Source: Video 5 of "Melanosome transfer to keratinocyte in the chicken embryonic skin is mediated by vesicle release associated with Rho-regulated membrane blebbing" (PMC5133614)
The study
The authors label the plasma membrane of melanocytes in chicken embryos and film them in pieces of living skin, to study how melanosomes (pigment organelles) pass from melanocytes to neighbouring keratinocytes. They also test the role of Rho signalling.

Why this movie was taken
It is part of the basic description of melanocytes at different ages, here embryonic day 12, with no inhibitor. Neural crest cells of the pigmented Hypeco nera strain were electroporated at day 2 with membrane-tethered EGFP (gapEGFP). The skin was later explanted, embedded in agarose medium and filmed by confocal microscopy at 38.5 °C. Green is the membrane of labelled melanocyte material, here a dendrite; grey is the transmitted-light image, in which melanin pigment is dark. Keratinocytes carry no label. The red arrow marks a feature chosen by the authors. Single panel; frames 5 s apart for 850 s. Scale not given.

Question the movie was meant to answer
How does the plasma membrane of a melanocyte dendrite behave at this age, and what happens to the marked feature and any pigment near it?

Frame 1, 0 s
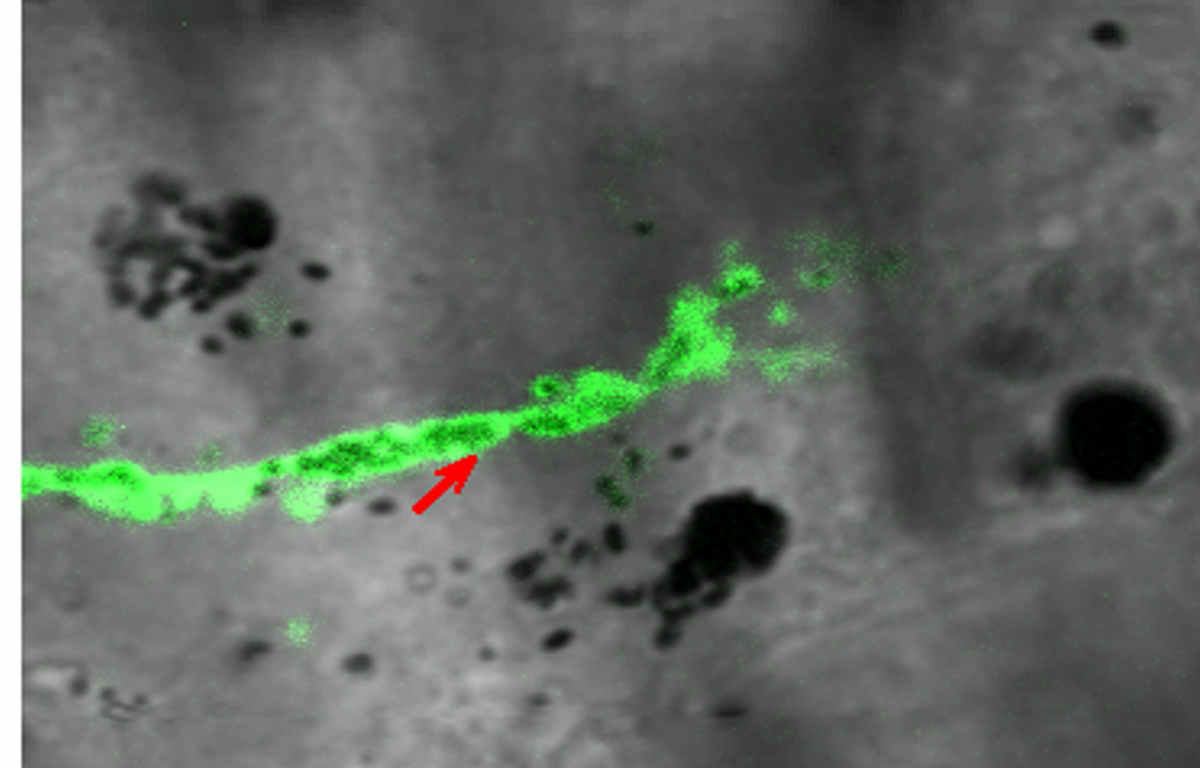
A melanocyte has extended a dendrite between unlabelled cells of the day-12 skin, bringing its pigment within reach of the keratinocytes that will receive it. Melanocytes arise from the neural crest, make melanin inside melanosomes, and move these along microtubules and actin into their dendrites. How the pigment then crosses into keratinocytes is debated: proposals include exocytosis of bare melanin, engulfment of dendrite tips, fusion of the two plasma membranes, and shedding of membrane-wrapped packets [PMC8123122]. GapEGFP helps separate these, because pigment shed inside melanocyte plasma membrane should carry the label with it. Rho signalling, tested elsewhere in the study, regulates actomyosin contraction, which could shape or pinch the membrane.

The dendrite is already uneven and loaded with pigment. Dark granules absorb the transmitted light inside the labelled shaft, right up to the marked site, so these dim stretches are melanosomes and not just unlabelled cytoplasm. Just beyond the arrow the shaft narrows to a neck, followed by a swelling with a small rounded protrusion, itself dark inside, and then a lobed end with labelled fragments around it. Some fragments may be separate vesicles, others processes leaving the focal plane. Below the shaft, a few pigment granules carry faint label, consistent with earlier shedding, while a labelled body farther back holds no visible pigment, so labelled membrane need not enclose a melanosome. The larger pigment clusters lack label, so they could lie in keratinocytes or in unlabelled melanocytes. One frame cannot show whether the neck is tightening.

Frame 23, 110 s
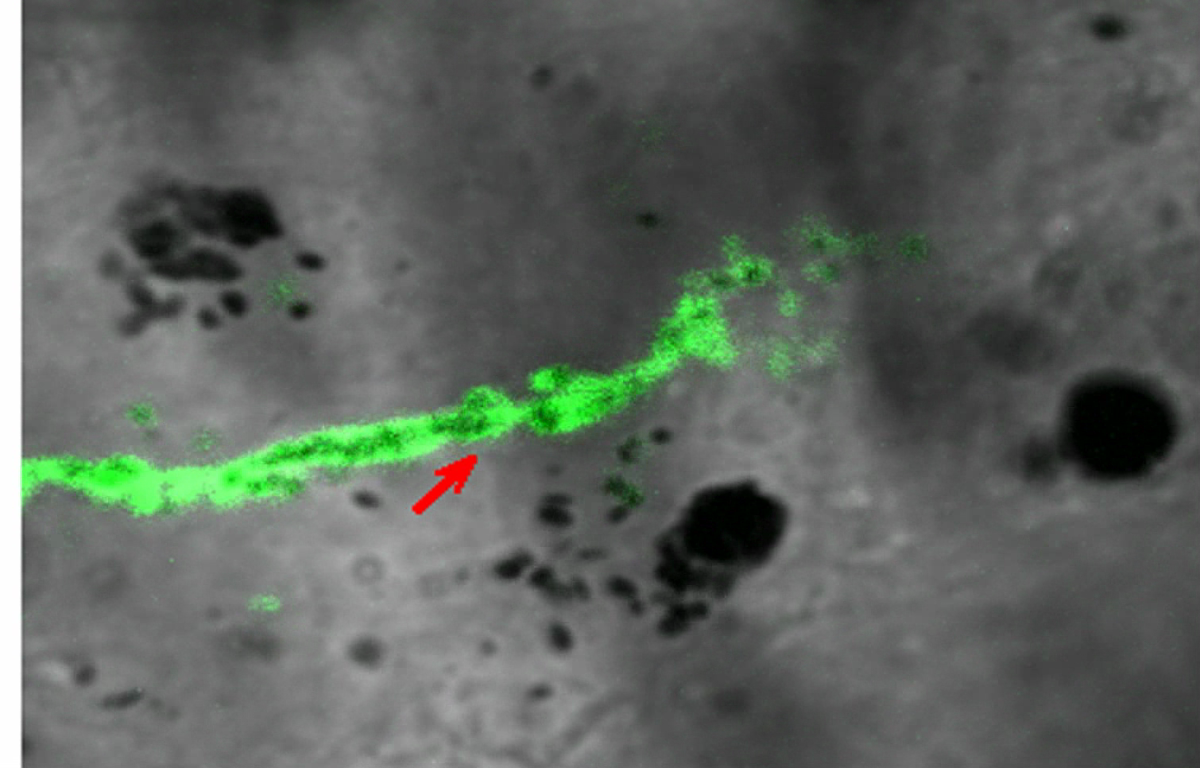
The dendrite is remodelling its surface, and the marked site has begun to bud with a melanosome inside. The membrane just proximal to the neck stays nearly smooth for over a minute, then lifts slightly by about 90 s and forms a rounded bud on the upper side by 110 s. From about 100 s a dark granule lies in the bud, apart from the row of granules in the shaft below, so pigment entered as the membrane rose. Such rapid, local swelling suggests a bleb: in other cells, actomyosin contraction raises internal pressure and pushes out membrane where its hold on the cortex is weak. Outflowing cytoplasm could then carry the granule along, but local actin assembly, or the granule itself being driven outward, would look similar.

The neck persists without clear progressive tightening, and the bud remains attached, so nothing has been shed here. Farther back, a lobe on the underside flattens toward the shaft, so surface bulges can also subside. The melanosomes inside the shaft shift, separate and crowd together, so transport continues along the dendrite while its surface buds. The faintly labelled granules below the dendrite remain separate from it.

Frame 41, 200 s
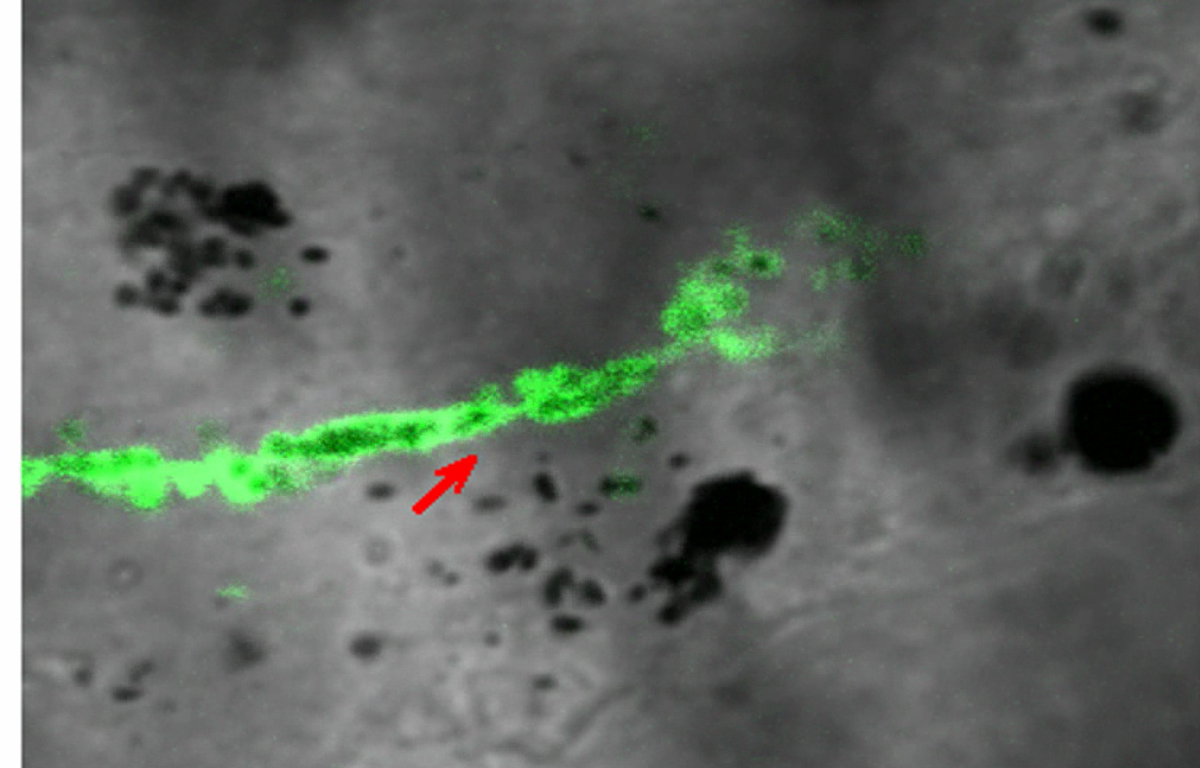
The dendrite takes back the bud at the marked site, with its melanosome, instead of releasing it. The bud shrinks by 140 s yet keeps its dark granule, distinct from another in the shaft beneath, until about 195 s; by 200 s only a low bump remains, the granule has rejoined the shaft, and no labelled packet lies beside it. Loading a melanosome into a bud is therefore not enough to release it. Just beyond the neck, the swelling's protrusion grows into a broad, rounded lobe by about 140 s, narrows to a small stub by 185 s, and has given way to a low bulge near the neck by 200 s. Rise and fall over a minute or two fits blebbing: in other cells, a bleb expands quickly and a new cortex, contracted by myosin, pulls it back over one to two minutes [PMC4632591]. Neither actin nor myosin is labelled here, so this remains an inference.

The neck still holds, so it may be a stable constriction rather than a cut in progress. Farther out, the link to the lobed end becomes thin and faint, through real narrowing or a shift in focus, which the sharper pigment clusters elsewhere suggest. The proximal shaft turns scalloped, so remodelling is widespread. No pigment visibly leaves the dendrite.

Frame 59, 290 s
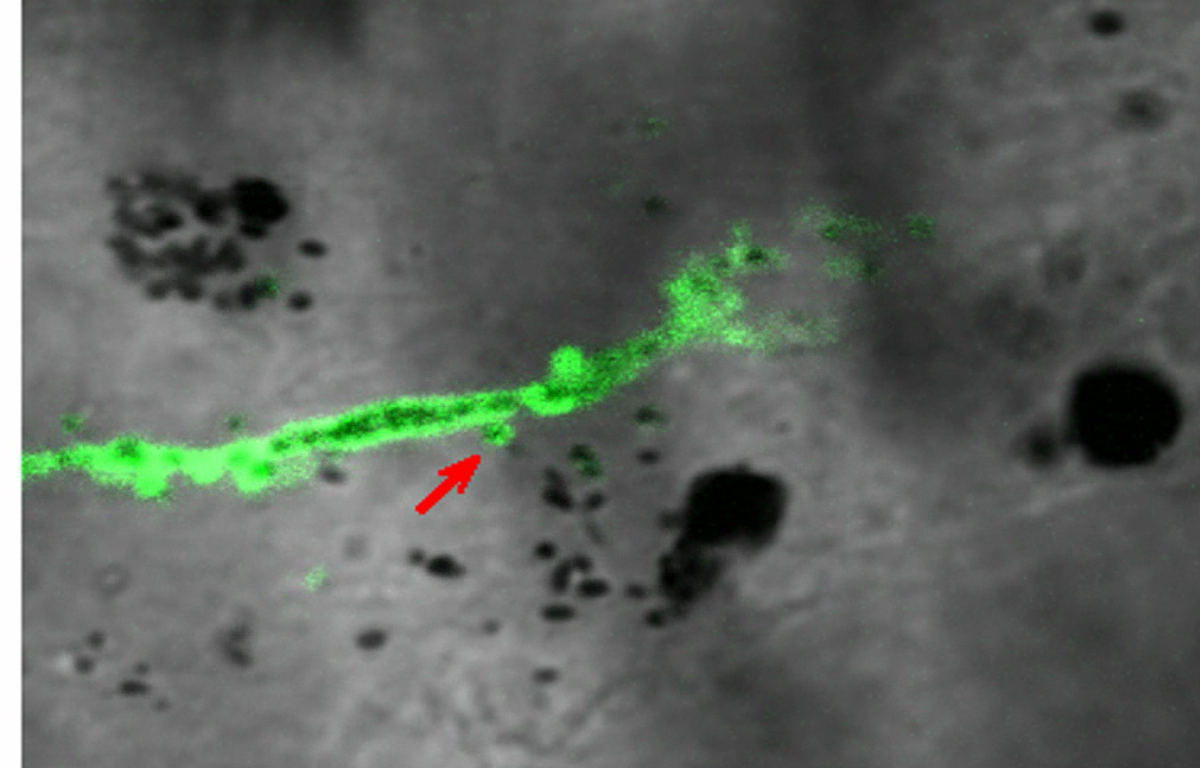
The dendrite now loads a melanosome into a second bud at the marked site, on the opposite side from the first. A dark granule moves through the shaft to the site beside the neck by 210–220 s, the membrane swells there, and by 235–240 s a small round bud hangs from the underside with a granule sliding into its base. By 270–290 s the granule forms the bud's dark core, clearly apart from the melanosomes in the shaft, and a narrow base, if any, joins the bud to the dendrite. It has lasted nearly a minute, but release would require it to move away from the shaft, which has not happened. Arrival of the granule just before the membrane rises suggests that cargo transport and budding are linked, though one event cannot show which drives the other.

Just beyond the neck, a lobe re-forms on the upper side by 215 s and becomes rounder, with a tighter base. It shows no dark granule by 290 s, so membrane here can bud without pigment. Repeated budding around the neck suggests locally weak membrane–cortex attachment or local contraction, though neither is measured. Meanwhile, the shaft next to the neck slims and its melanosomes advance toward it. The link to the lobed end looks thicker again, so its earlier thinning was reversible or focal, not severing.

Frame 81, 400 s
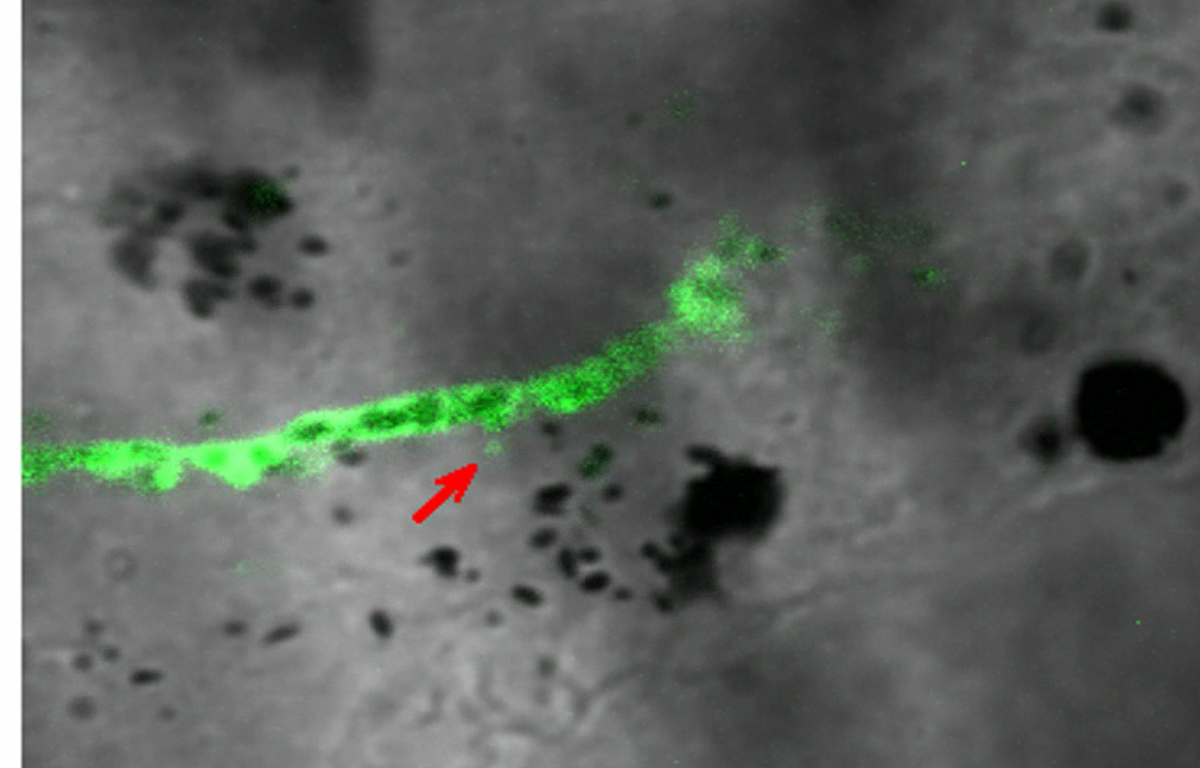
The dendrite draws the melanosome in its second bud back toward the shaft, while a tag of membrane stays outside. Until 375 s the bud persists beside the neck as a labelled rim around a dark granule, clearest at 355–370 s, so it has held its cargo for over two minutes, near the upper end of the time blebs in other cells take to rise and retract [PMC4632591]. By 380 s the bud has collapsed within one or two frames, its dark core has merged with the granules in a widened stretch of shaft, and what remains is narrow and continuous with the dendrite. The bud had therefore kept an open connection, wide enough for a melanosome to pass. From 390 to 400 s only a faint speck of gapEGFP lies below the shaft. It could be a shed fragment, the tip of a thin process or membrane leaving focus, and it contains no visible pigment.

Beyond the neck, the upper lobe collapses within 20 s, faster than its earlier counterpart. The shaft's dark interior resolves into a row of melanosomes reaching the neck, which has widened. The distal fragments fade, but the pigment clusters also change sharpness, so focal drift may explain this.

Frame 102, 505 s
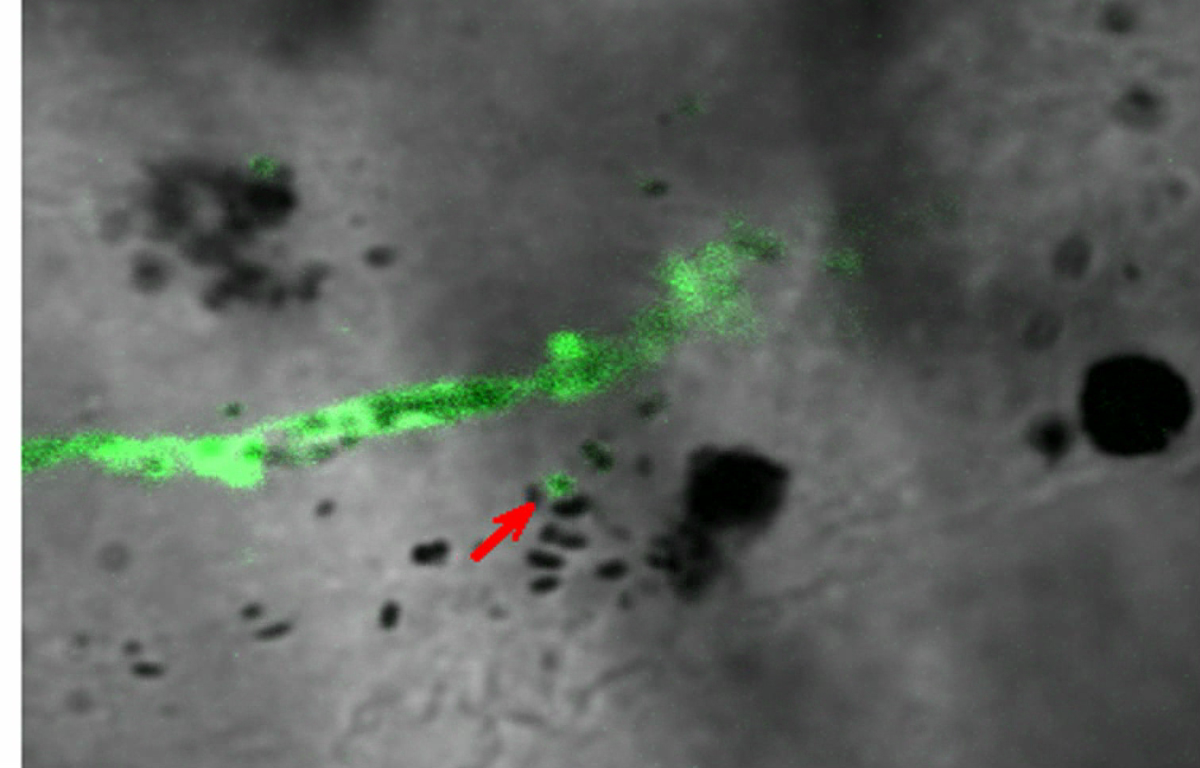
The dendrite sheds a membrane-bound packet carrying a melanosome at the marked site. The speck below the shaft proves to be joined to it again at 405–415 s, as the tip of a short stub. At 425 s a dark granule re-emerges from the shaft into the base of this stub, and by 435 s the process slants outward, thin at its tip, toward the neighbouring pigment granules. By 440 s the whole body, still elongated, lies clear of the dendrite with its tip against one of those granules and no visible stalk; it rounds up by 450–455 s around a dark core. It then moves farther away, mostly after 470 s, and settles among the granules by 505 s.

The drawn-out shape and the rounding afterwards suggest that the membrane was under tension until scission, either from forces in the dendrite or from a neighbouring cell pulling on the tip; a fine tether could remain unseen. The granules may lie in a keratinocyte, but without a label for that cell, uptake is not shown. The core is darker than its surroundings in transmitted light and about as wide as nearby granules, which identifies it as pigment, probably a single melanosome.

The neck thins to a strand yet holds, so the packet came from the side of the shaft, not from severing the dendrite. Beyond it, the upper lobe re-forms by 435 s and persists, becoming more compact.

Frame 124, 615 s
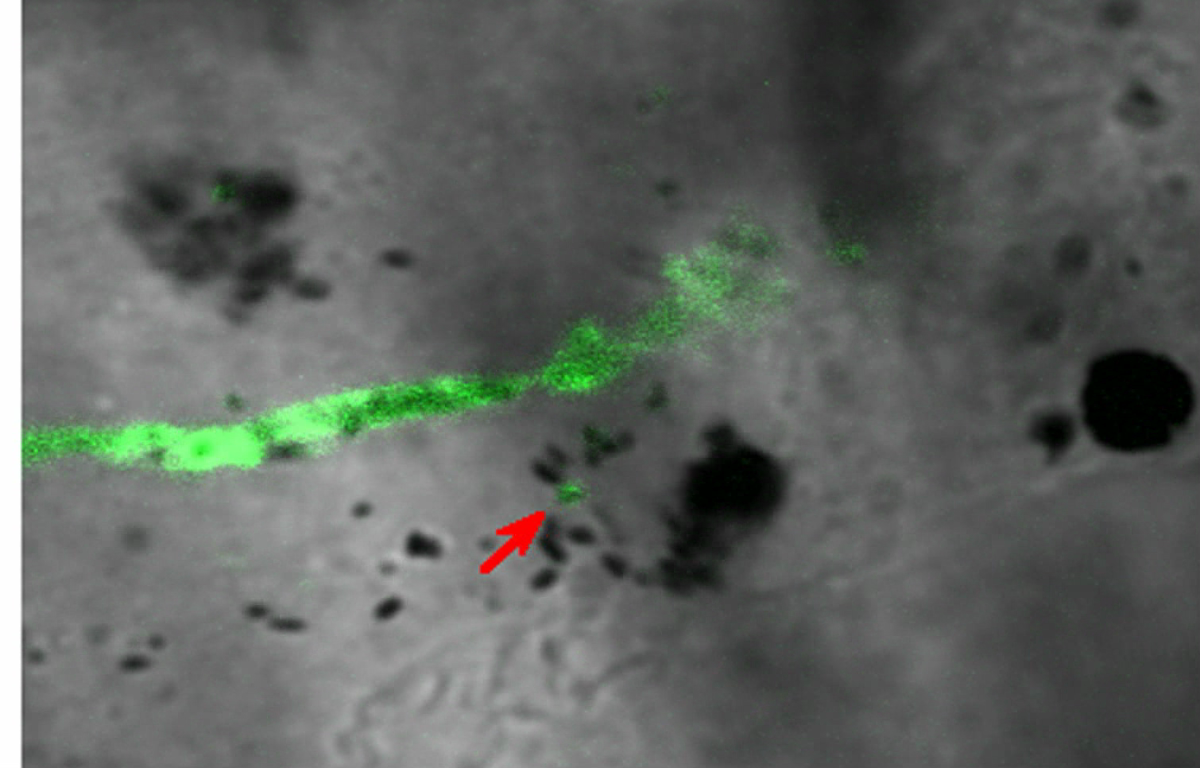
The shed packet stays intact and separate, now surrounded by pigment granules. Its gapEGFP signal persists as a compact body almost three minutes after release, so its membrane has not visibly fused with another membrane and dispersed. Its travel has slowed to a small drift, while the granules rearrange, and by 580–615 s some lie on its dendrite-facing side as well. The packet may therefore have entered the keratinocyte that probably holds these granules, or it may be resting against that cell's surface; without a recipient membrane label, the two cannot be separated. Its dark core stays with it as the neighbours shift around it, so the pigment belongs to the packet and is not a granule lying in front of it.

The dendrite keeps blebbing without releasing another visible packet. The upper lobe beyond the neck sinks back by 525 s, then rises and falls again before a low bulge returns at 615 s. Farther back, rounded lobes bulge from the underside at 525–580 s, then blend into a thicker shaft. Melanosomes lie at their bases, and one very dark granule sits against a lobe, but whether that one is inside the dendrite is unclear. Budding thus usually ends in resorption, and shedding is the exception here.

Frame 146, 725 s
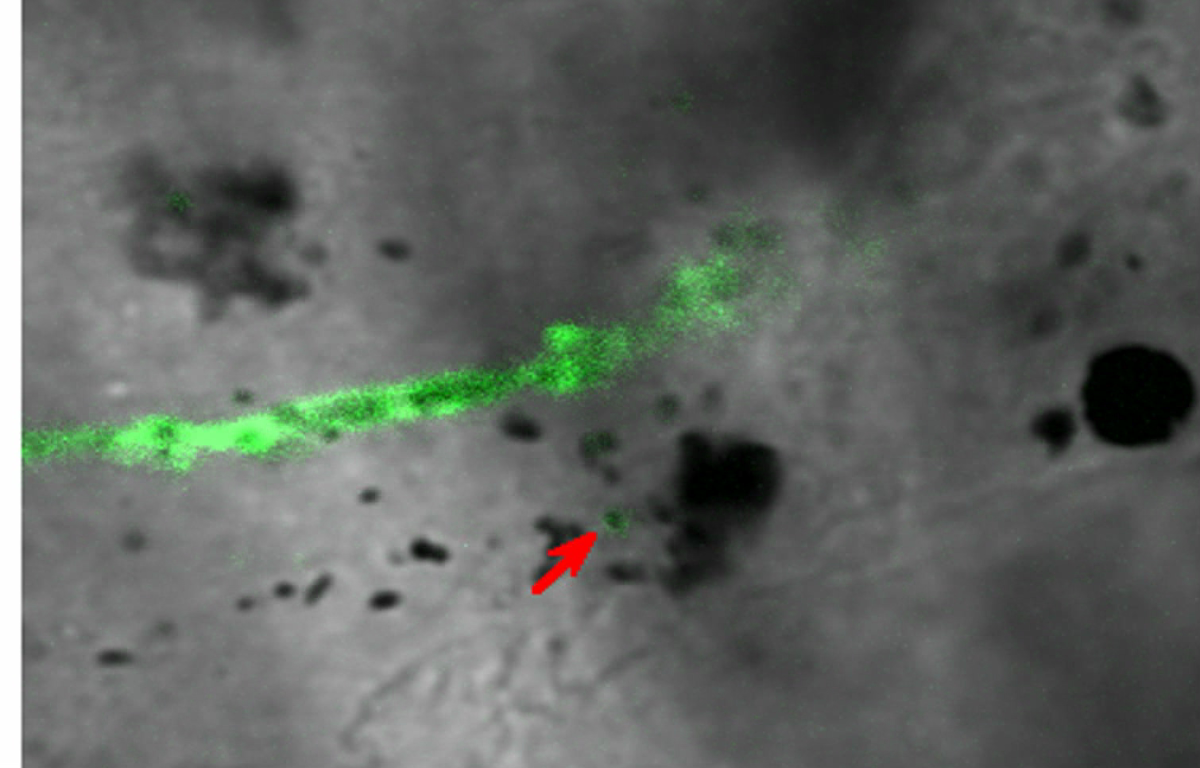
The shed packet is moving again, deeper into the pigment rather than back to its parent dendrite. It makes almost no net progress until about 670 s, then advances toward the large pigment cluster by roughly two of its own diameters, fastest after 705 s. Motion after a pause could mean the packet is inside the presumed keratinocyte and carried by its cytoskeleton, but that cell's surface or the tissue could also be moving it. Surrounding granules rearrange on different paths, so whole-field drift alone does not explain this. Label and dark core make the whole advance together, as expected of a melanosome wrapped in melanocyte membrane; a passing granule would have been left behind. The gapEGFP is fainter than before, but older labelled granules and the dendrite have dimmed too, so bleaching or focus is likelier than membrane breakdown.

The neck widens by 690–725 s, so it is a reversible constriction rather than a cut in progress. Beyond it, the upper lobe subsides by 670 s and re-forms by 705–725 s as a round, attached bud. Farther back, an underside lobe rounds up at 635–650 s, then flattens. The dendrite sheds no second packet.

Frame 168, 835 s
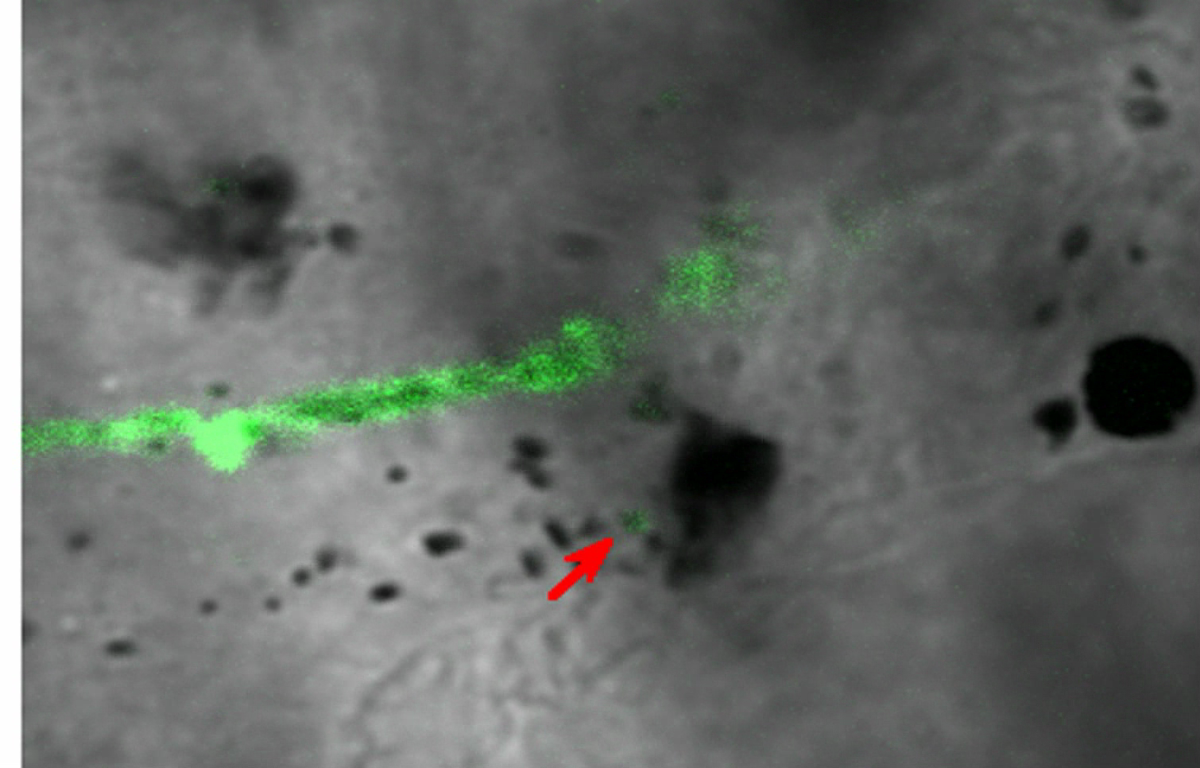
The shed packet, still holding its dark core, works a little deeper into the pigment without returning to the dendrite or visibly dispersing. It barely moves until about 780 s, then makes a short advance by 815 s and comes to lie close to the large cluster. Its gapEGFP persists more than six minutes after release, so membrane fusion or breakdown is not evident. A pair of faintly labelled dark granules nearby takes a separate path after 760 s, passing between the large cluster and the distal dendrite. Such separate paths suggest local transport, probably within or along the presumed keratinocyte, but uptake remains unproven.

Farther back, the dendrite pushes out a new underside lobe from 745 s and keeps it as a broad, attached bulge to 835 s. The lobe is filled with label but transmits light freely, apart from one dark granule at its base, so it is a mostly pigment-free bulge with a melanosome held where it meets the shaft. Not every bulge takes up cargo, then. The lobe beyond the neck stays attached as an upright stub. The link to the distal end fades almost completely, but earlier recovery argues against calling this severing.

